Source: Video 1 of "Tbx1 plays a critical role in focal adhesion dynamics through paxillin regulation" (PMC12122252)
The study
The authors lower the level of the transcription factor Tbx1 by siRNA in cultured C2C12 cells (undifferentiated mouse myoblasts) and study cell adhesion to the extracellular matrix, focal adhesions and the signalling linked to them.

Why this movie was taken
It is the control of a pair; the companion movie shows a Tbx1-depleted cell. This cell received non-targeting control siRNA (NT) and, 24 h later, a plasmid for vinculin-GFP (green), which marks focal adhesions; the authors call any GFP structure larger than 0.05 µm² a focal adhesion and do not separate out smaller focal complexes. The cell is described as migrating. It was filmed on a glass-bottomed dish with a spinning disc confocal microscope, about 48 h after siRNA. Single panel, one channel. The methods say imaging ran for 2-3 h; the frame interval and the exact length of this movie are not given, and no clock or scale bar is printed. The file has 241 frames, of which about 105 are distinct, so many are repeats.

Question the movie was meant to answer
How do individual focal adhesions behave over time in a migrating control cell: do they form, persist or disappear, and where?

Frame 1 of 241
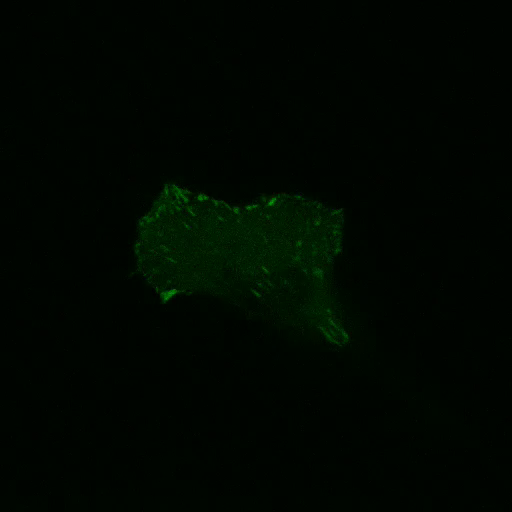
This myoblast grips the matrix on the glass through focal adhesions, where integrins bind matrix outside and talin links them to actin inside. When actomyosin pulls, talin stretches and exposes sites for vinculin, which reinforces the link to actin; in epithelial cells some vinculin also joins talin in nascent contacts before much load (PMC8009661). Vinculin-GFP therefore reports where the cell has built these linkages, though not directly how much force each carries. In migrating cells generally, small adhesions form under the advancing edge, some mature under tension, and others disassemble, while rear adhesions must release for the body to follow. The movie asks how that cycle runs with Tbx1 left intact, as the baseline for the depleted cell.

The cell is now spread and anchored mostly at its margin. Vinculin gathers in short patches along the broad end and its sides, with larger clusters at two corners, and the edges bow inward between anchored points, as expected of a contractile cortex. Scattered short streaks lie further in, over a diffuse background that is probably cytosolic vinculin. Opposite the broad end, the body narrows into a process whose tip holds long adhesions aligned with its axis, consistent with pulling along it. This is probably a trailing tail, but one frame cannot establish direction or which adhesions are growing or dissolving.

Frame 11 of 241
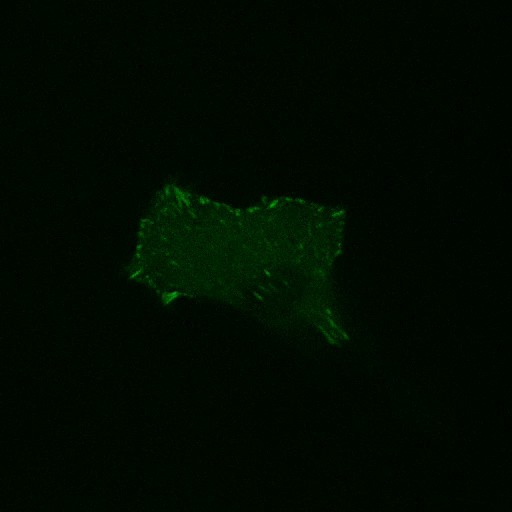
The myoblast is redistributing its grip within an outline that has barely moved. At the broad end, a strong elongated adhesion now occupies a corner where only a faint spike reached out before. A small protrusion probably touched down there, and its contacts recruited vinculin as actomyosin pulled on them. The neighbouring margin has gone from rounded to straighter between discrete adhesions, consistent with tension between anchors. Vinculin also concentrates at the opposite upper corner, while several patches just inside that side and streaks inside the broad end have faded, suggesting disassembly, though a focus or brightness shift could contribute.

The large lower-corner adhesion and the cluster of streaks near the base of the process persist, so turnover is selective. In the process, vinculin no longer curves around the tip but lies in straight parallel streaks, as if aligned along its pull; the tip has not clearly released. The change appears in one step after repeated images, so its speed is unknown.

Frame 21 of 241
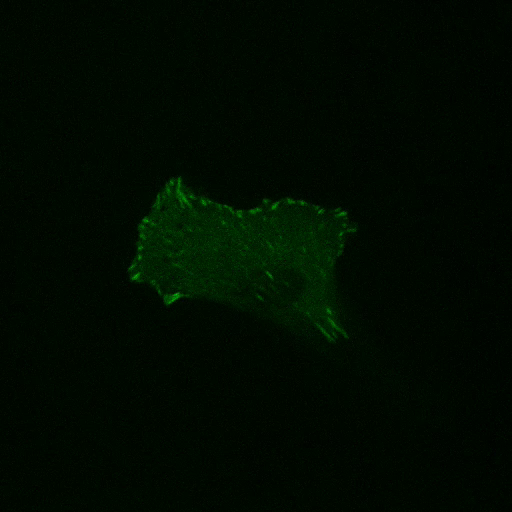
The myoblast is extending at its corners and fixing the gains with new adhesions, while most older grips hold. At the broad end's upper corner, vinculin now reaches outward into the area where only faint spikes showed before, and fresh patches line the margin running down from it. Probably actin polymerization pushed the membrane out, and nascent integrin contacts beneath it recruited vinculin as they came under load. A second, smaller protrusion carrying vinculin juts from the side nearer the process, so the cell is probing in more than one direction.

Inside the cell, near the base of the process, one streak has shrunk and dimmed while its neighbour persists. Because these lie close together, a focus shift alone explains this poorly, which strengthens the case for local disassembly. The large lower-corner adhesion also persists. The streaks in the process look thinner, but their tip has hardly moved: the presumed tail still holds, and the cell is reshaping without clear net translocation.

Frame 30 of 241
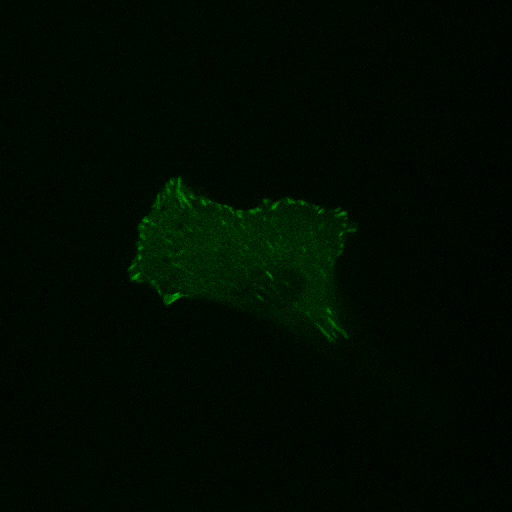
The myoblast shows no detectable change over this interval: every vinculin patch along the margin, the paired streaks inside the cell and the parallel adhesions in the process keep the same position, length and relative strength. The file repeats many images, and this match is close enough that these are probably repeats of one exposure, so it cannot be taken as evidence that the adhesions are long-lived.

The held view does help with polarity. A dim oval beside the inner streaks is probably the nucleus, which excludes most vinculin, and it sits toward the process, as nuclei often sit behind the front in migrating cells. A very faint haze also seems to continue past the process adhesions, so the cell may have a thin tail above the focal plane; the earlier notes' "tip" may be only the last adhesion in focus.

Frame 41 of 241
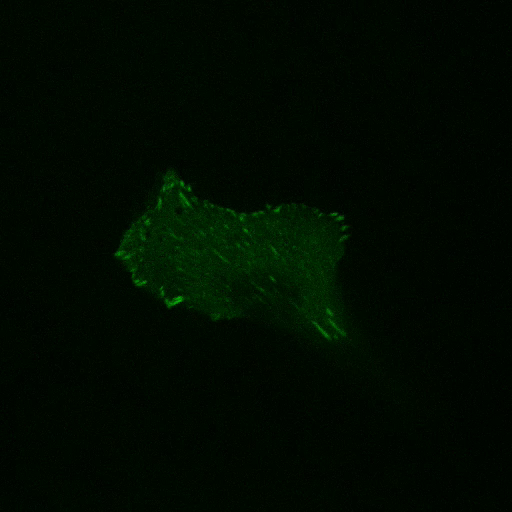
The myoblast is now advancing its broad end away from the process, the clearest sign so far that this end is the front. A thin sheet first spread beyond the row of adhesions that had marked the margin, leaving them roughly in place and now inside the cell. Vinculin then strengthened in patches at the pointed new edge while much of the bypassed row dimmed and broke up. This order fits actin-driven protrusion, new integrin contacts being reinforced at the edge, and older ones disassembling behind it.

Later, the upper corner pushed out a faint veil ahead of its adhesions, and the formerly bowed lower side bulged outward with only weak vinculin, probably because contacts there are still young. Finer streaks aligned roughly with the process are clearer in mid-cell; they may be new adhesions or slightly better focus.

The large lower-corner adhesion and the process streaks persist, but the two have come slightly closer together, and the dark oval of the nucleus lies further toward the front. Most other contacts keep their places relative to the lower corner, so the process streaks are probably the ones moving. The rear still grips while it creeps inward, so the cell is beginning to translocate as well as elongate.

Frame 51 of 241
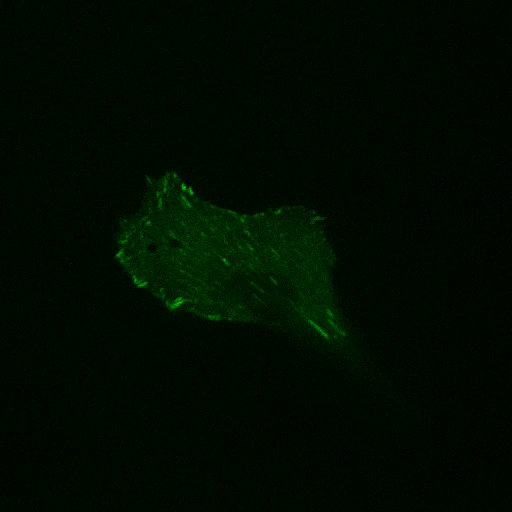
The myoblast is giving up its side protrusion while consolidating the front, which makes its shape more polarized. On the side nearer the process, the cluster of vinculin patches is gone from its old position and the margin has drawn inward. One patch now sits at the retreated corner, either newly built or slid inward. Probably local adhesions weakened and contractility pulled the edge back, though the loss of grip and the retraction appear in the same step, so their order is unknown.

On the opposite lower side, the bulge has gained stronger vinculin along a straighter edge, supporting the idea that its contacts were young and are now maturing under tension. At the front, the faint veil at the upper corner now holds short streaks and a spike, and the pointed edge has broadened.

The large lower-corner adhesion persists, and one process streak now reaches further toward the cell body, so the rear is still holding. Round dark voids behind the front are probably vacuoles, perhaps macropinosomes, excluding vinculin.

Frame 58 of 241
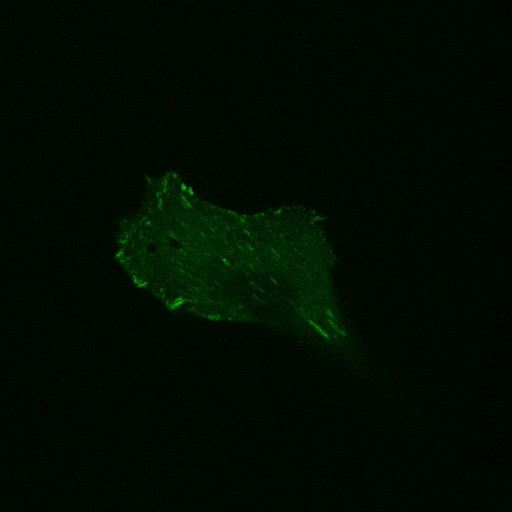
The myoblast shows no detectable change over this interval: the front patches, mid-cell streaks, process adhesions and even the dark voids all match the previous view. These are probably repeats of one exposure, so they say nothing about how long an adhesion lasts.

The held view does show how the cell now distributes its grip. Streaks in mid-cell and in the process share the cell's long axis, while those in the upper front corner angle toward that corner. Adhesions generally elongate along the actin bundles that pull on them, so the cell probably carries one main line of tension from front to rear and a separate local pull at this corner. The margin between the retracted side corner and the process has almost no vinculin patches, so that stretch is probably held mainly by its two ends and could be drawn in further, though actin and force are not imaged here.

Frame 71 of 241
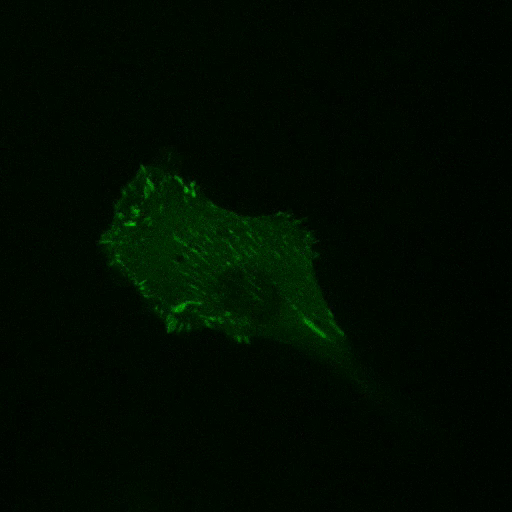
The myoblast is building its front in successive rows of adhesions while drawing in its side. Between the upper corner and the pointed edge, the bowed margin first filled out and gained a row of vinculin patches. The membrane then moved past that row, leaving thicker patches inside the edge, so some bypassed contacts here seem to grow rather than dissolve, probably under actomyosin pull.

At the lower corner, a new protrusion passed the large adhesion and set down short parallel contacts, and later another pair appeared further along the lower side. The large adhesion stayed nearly in place and gained a curved inward tail, perhaps along an actin bundle.

The vinculin-poor margin between the side corner and the process has drawn in, as anticipated, leaving short spiky streaks at the corner. Contractility probably outpulled its few contacts. The main process streak has gained about half as much vinculin again, growing mainly at its end nearer the body while its outer end creeps in, and the nucleus has moved further forward. The rear therefore strengthens its grip and shifts it toward the advancing body rather than staying fixed.

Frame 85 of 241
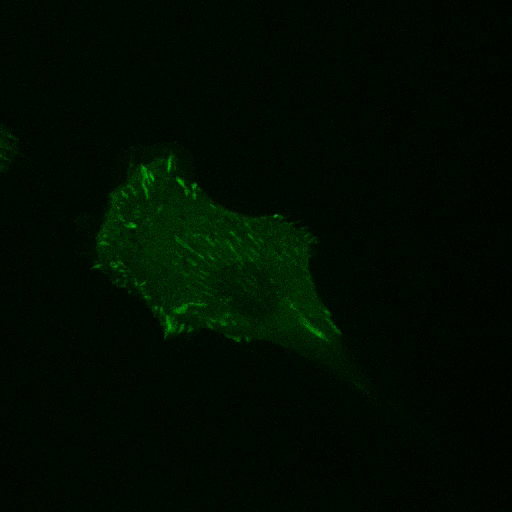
The myoblast is concentrating its grip at the two outer corners of the front while dissolving some of the contacts it has passed. At the upper corner, vinculin patches have lengthened into strong streaks pointing outward, and a robust adhesion now occupies the site of a faint spike, with a dim veil beyond it. Contacts there probably matured under tension while actin kept extending the membrane.

Just behind the front edge, most of the thick patch cluster is gone and one patch remains, so the growth suggested earlier was short-lived for most of that cluster. The large lower-corner adhesion has also thinned and dimmed as contacts nearer the tip strengthened, its first clear weakening. The foremost point has shifted toward the lower side, with new patches behind it.

The side margin has drawn in further, losing spiky contacts, while the process streaks still hold. A neighbouring cell's adhesions now enter the field ahead. Most of this came in one step after repeated images.

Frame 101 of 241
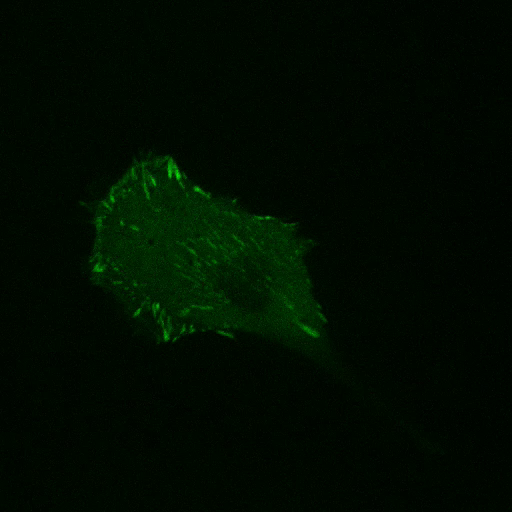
The myoblast is starting to loosen its rear while it renews its front. In the process, the outer ends of the parallel vinculin streaks now lie clearly closer to the cell body, most clearly along the side margin, and the tail beyond them has thinned to a faint strand. Older front adhesions stay near their sites, so this is not drift of the whole view. Contractility is probably sliding these contacts inward or dissolving their outer ends, although the rear has not fully detached.

At the front, vinculin first concentrated at the foremost point and the lower corner gained longer streaks, while the upper-corner veil disappeared. A fresh fringe of adhesions then filled the margin below the upper corner, and a faint new sheet spread between the foremost point and lower corner, with a new adhesion beneath it. The large inner adhesion there has mostly gone, leaving its curved inward streak, and nearby lower-side patches have also gone. Grip is therefore shifting outward by new assembly and by loss of bypassed contacts.

The neighbouring cell ahead first reached a little further in with spiky adhesions, then left the field; no contact between the two cells is seen.

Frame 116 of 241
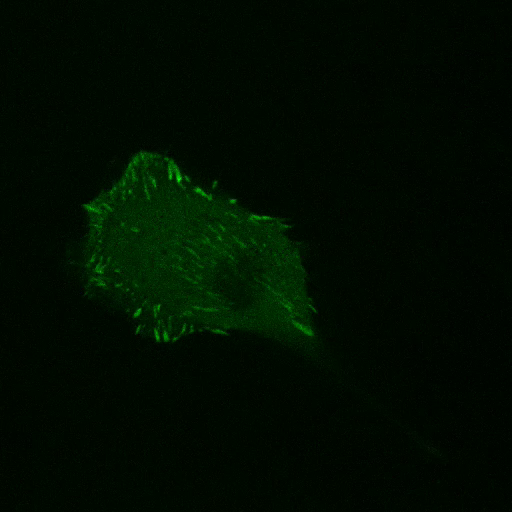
The myoblast is converting a probing spike into a new front anchor while its rear edge keeps drawing in. Where a faint spike reached ahead of the margin between the upper corner and the foremost point, a strong vinculin streak now marks a new corner. This fits an actin-rich protrusion touching down and its contacts being reinforced under load. The margin between this anchor and the upper corner has bowed inward, consistent with tension between them, and another faint sheet extends ahead of the foremost point. On the flank behind the upper corner, small vinculin spots have appeared just outside the main edge, probably contacts beneath a thin protrusion.

At the lower corner, the clustered adhesions are now separate, outward-pointing streaks, and the curved streak left by the large inner adhesion persists unchanged. The small bypassed patches behind the front have nearly gone. The side margin has moved inward again, and the main process streak has shifted further toward the body, favouring gradual sliding or end-loss over abrupt detachment; a thin tail remains. The nucleus has also moved forward again, so the body is following the front. All this appears in one step after repeated images.

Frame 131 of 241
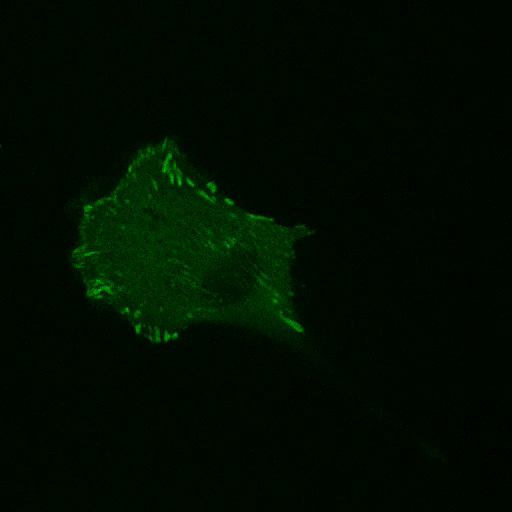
The myoblast is turning its newest protrusions into grip while its rear is drawn forward. Beneath the faint sheet ahead of the foremost point, vinculin first formed a fan of short streaks. These then condensed into two stronger clusters, while the recent corner anchor stayed put but shortened as the edge beside it advanced. The upper corner repeated the sequence: a veil spread past its streaks, then a fringe of adhesions appeared at its tip. This order supports protrusion first, then reinforcement of integrin contacts under load.

Further back, streaks along the lower side have gone and many mid-cell streaks have faded while others nearby persist, suggesting selective disassembly. The side margin has retracted again, though its corner extended a small vinculin-bearing spike. The main process streak remains strong yet lies closer to the body, and the nucleus has moved slightly forward. This strengthens the case for contractile sliding or treadmilling of the rear adhesion, with the body following, while the thin tail remains.

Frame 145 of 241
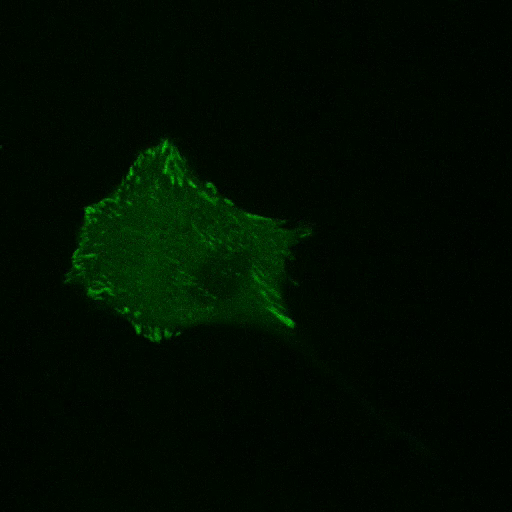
The myoblast is bringing its rear forward by shifting and reinforcing its grip there, not by letting go in one release. The main process streak stays strong but its outer end lies closer to the body again, and longer parallel vinculin streaks now run between it and the nucleus. Actomyosin is probably pulling these contacts inward while tension recruits more vinculin along the same line. The side margin has drawn in past a small vinculin spot left outside it, probably on a retraction fibre, and the nucleus has moved slightly forward. The far tail is fainter and seems to end nearer the body, though a focus change could contribute.

At the front, the upper corner's fringe has become discrete, stronger patches, as expected of young contacts maturing. The veil beside the recent anchor has vanished without lasting gain, whereas a small vinculin-bearing spike now extends near the foremost point. The cluster behind it and the lower corner's innermost contacts have thinned. All this comes in one step after repeated images.

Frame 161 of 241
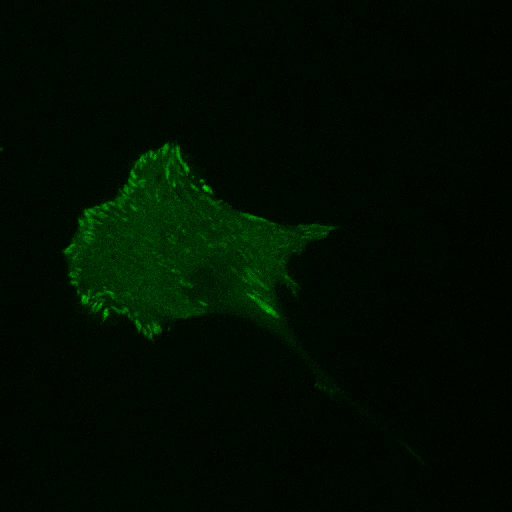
The myoblast is lining its front with a more continuous row of adhesions while its body pulls away from a tail that is still long. Streaks now fill the bowed margin below the upper corner, and the foremost point has shifted beside the earlier spike, which is gone. Along the lower side, a faint fringe first passed the clustered contacts, then stronger vinculin patches appeared within it, again protrusion before reinforcement.

At the rear, the main streak has moved almost its own length toward the nucleus and is now slightly dimmer, supporting sliding or treadmilling. The tail is clearer, with new faint vinculin partway along and a thin streak near its far end, so it probably still grips at both places. A small finger also juts out beside the process.

The side corner has lengthened outward in steps and gained parallel streaks, so this flank is not simply retracting. Near the upper corner, small bright patches now sit outside the withdrawn edge, suggesting membrane retracted faster than those contacts dissolved.

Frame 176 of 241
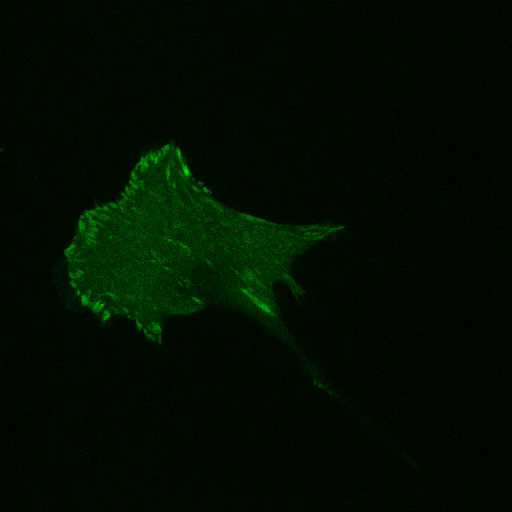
The myoblast is holding its established front while testing new ground and tightening its flanks. Most front adhesions keep their places, but a very faint veil now extends beyond the foremost point without clear vinculin patches, probably a thin protrusion that has yet to build strong contacts. Behind the nearby lower-side adhesions, the bypassed inner row has largely faded, while a few mid-cell streaks have become clearer.

The lower corner has sharpened into an outward-pointing tip as the margin beside it bows inward, and the side corner has grown longer and narrower, both consistent with contractile edges pulling between anchors. At the upper corner, one streak facing the rear has strengthened while the small patches left outside the edge have dimmed, supporting their gradual dissolution.

The main rear streak has again shifted toward the nucleus, while its neighbours have become more diffuse. Vinculin partway along the tail is stronger, but the far streak is fainter and slightly closer to the body, so the tail may be shortening while still gripping midway. Most of this arrives in one step.

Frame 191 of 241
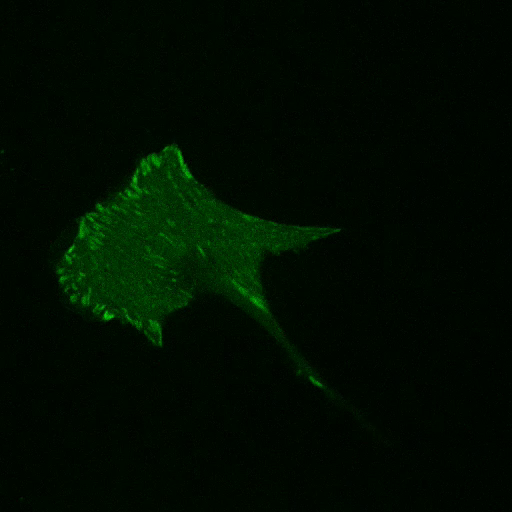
The myoblast has turned its newest ground into grip and is hauling its rear after it. The veil beyond the foremost point, previously without clear vinculin, first gained a cluster of short adhesions, and another faint sheet now lies outside them. The neighbouring bowed margin put out a weak veil and then filled in, with its row of streaks extending outward, again protrusion before reinforcement.

Behind the lower corner, one adhesion held a small point of membrane while the edge around it drew back; then the adhesion disappeared and the point retracted, suggesting it was a local anchor. The finger beside the process shortened and was absorbed, and the small patches left outside the upper corner have gone.

The main rear streak and nucleus have both moved forward. Midway along the tail, vinculin has strengthened about threefold. In the latest step the thin far streak has gone and the tail's visible end has drawn in by about a third of the length beyond this mid-tail grip. The far contact has probably released, with contractility shortening the tail back toward the grip that still holds, although loss of focus could exaggerate the change.

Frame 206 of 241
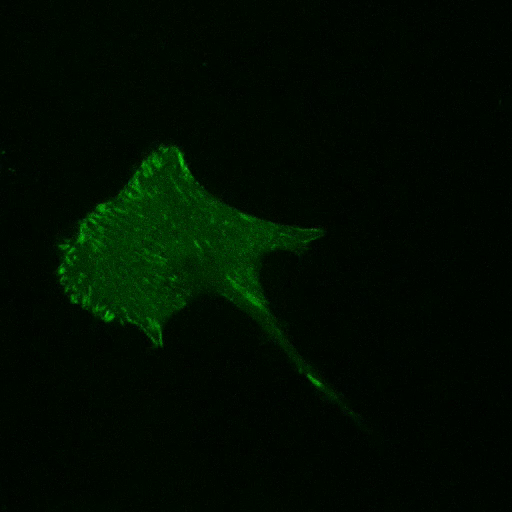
The myoblast is shortening from behind while its front mostly holds its ground. The side corner has pulled back, and its single sharp tip is now blunt, with separate vinculin streaks on either side; its outermost grip probably gave way and contractility drew the edge back to contacts still holding. The tail's visible end is also closer to the body, yet the mid-tail adhesion is stronger and has moved only slightly, consistent with load concentrating there. By contrast, the main rear streak, long the strongest grip at the tail's base, has moved further toward the nucleus and become dimmer and more diffuse, perhaps starting to disassemble.

At the front, part of the faint sheet has been replaced by a small cluster of adhesions beside the foremost point, while the foremost edge itself has not clearly advanced. The lower corner's adhesion has thinned into streaks along its two edges. All this comes in one step after repeated images, so the order is unknown.

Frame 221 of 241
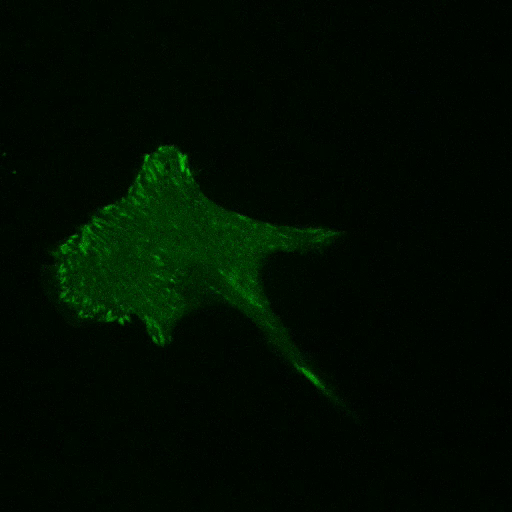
The myoblast is shifting its rear grip outward along the tail while its front opens a new sheet. The mid-tail adhesion has lengthened mainly at its end nearer the body, with its outer end almost fixed. That fits vinculin being added along a loaded actin bundle better than the whole contact sliding. The main rear streak meanwhile splits into thinner, dimmer lines, supporting its disassembly, and the tail's visible end draws in slightly.

At the front, the small cluster beside the foremost point first strengthened and then joined its neighbours along the edge. A very faint veil then spread beyond them, still without clear vinculin, so it probably has few mature contacts. The margin toward the upper corner bows inward more. A pair of mid-cell streaks vanished early while another nearby brightened, so turnover inside remains selective.

The lower corner's streaks closed into a loop, then its tip blunted. The side corner, retracted before, has extended again in the latest step, so that flank still probes.

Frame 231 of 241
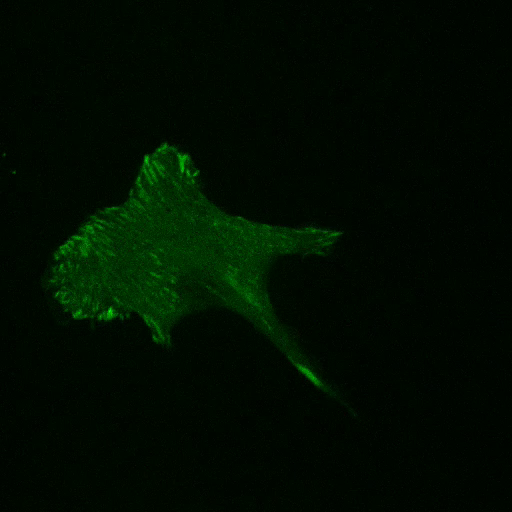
The myoblast is again converting a veil into grip at the front. Where the sheet beyond the foremost point lacked clear vinculin, short patches now fill its inner part and the anchored edge lies further out. Probably actin polymerization opened this ground, and young integrin contacts recruited vinculin as they took load.

Gain is uneven. Between the front and the upper corner, the margin has drawn in slightly, deepening the notch below that corner even though a dense fringe of streaks lines the edge. Along the lower front, the edge has also drawn in slightly, with vinculin concentrated in one stronger cluster and thin spikes left outside, consistent with local contraction. The upper corner has built a new adhesion on its rear-facing side, where only faint spikes reached before, and the side corner's streaks are stronger, so its re-extension has been anchored.

The main rear streak has dimmed further, while the mid-tail adhesion barely shifts, so the tail still holds there. All this comes in one step after repeated images.

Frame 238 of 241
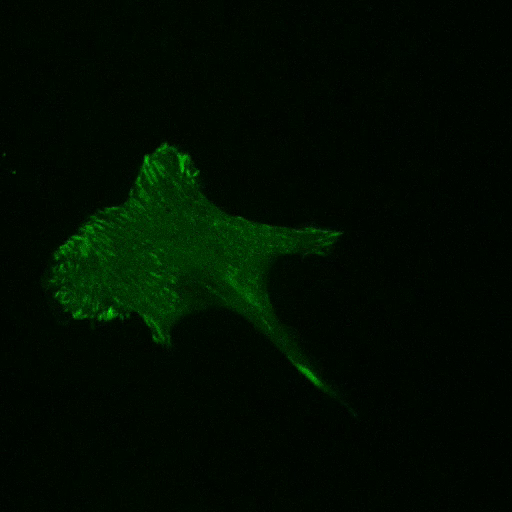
The myoblast shows no detectable change over this interval: the front fringe, side-corner streaks, fading main rear streak and mid-tail adhesion all match the previous view. These are probably repeats of one exposure, so they say nothing about adhesion lifetime.

The held view does show where the cycle stands near the movie's end. At the front, many short vinculin streaks fan out roughly at right angles to the curved edge, probably sharing the pull among many contacts, with a very faint rim still beyond them. At the rear, one long adhesion dominates the tail, so grip there probably depends on few sites. The concave margin between the lower corner and the tail has almost no patches, as expected of an edge held under tension from its two ends.

Across the movie, this control cell formed adhesions mainly beneath new protrusions and lost many that it had passed. Its far tail has shortened, but the mid-tail grip has not visibly released.

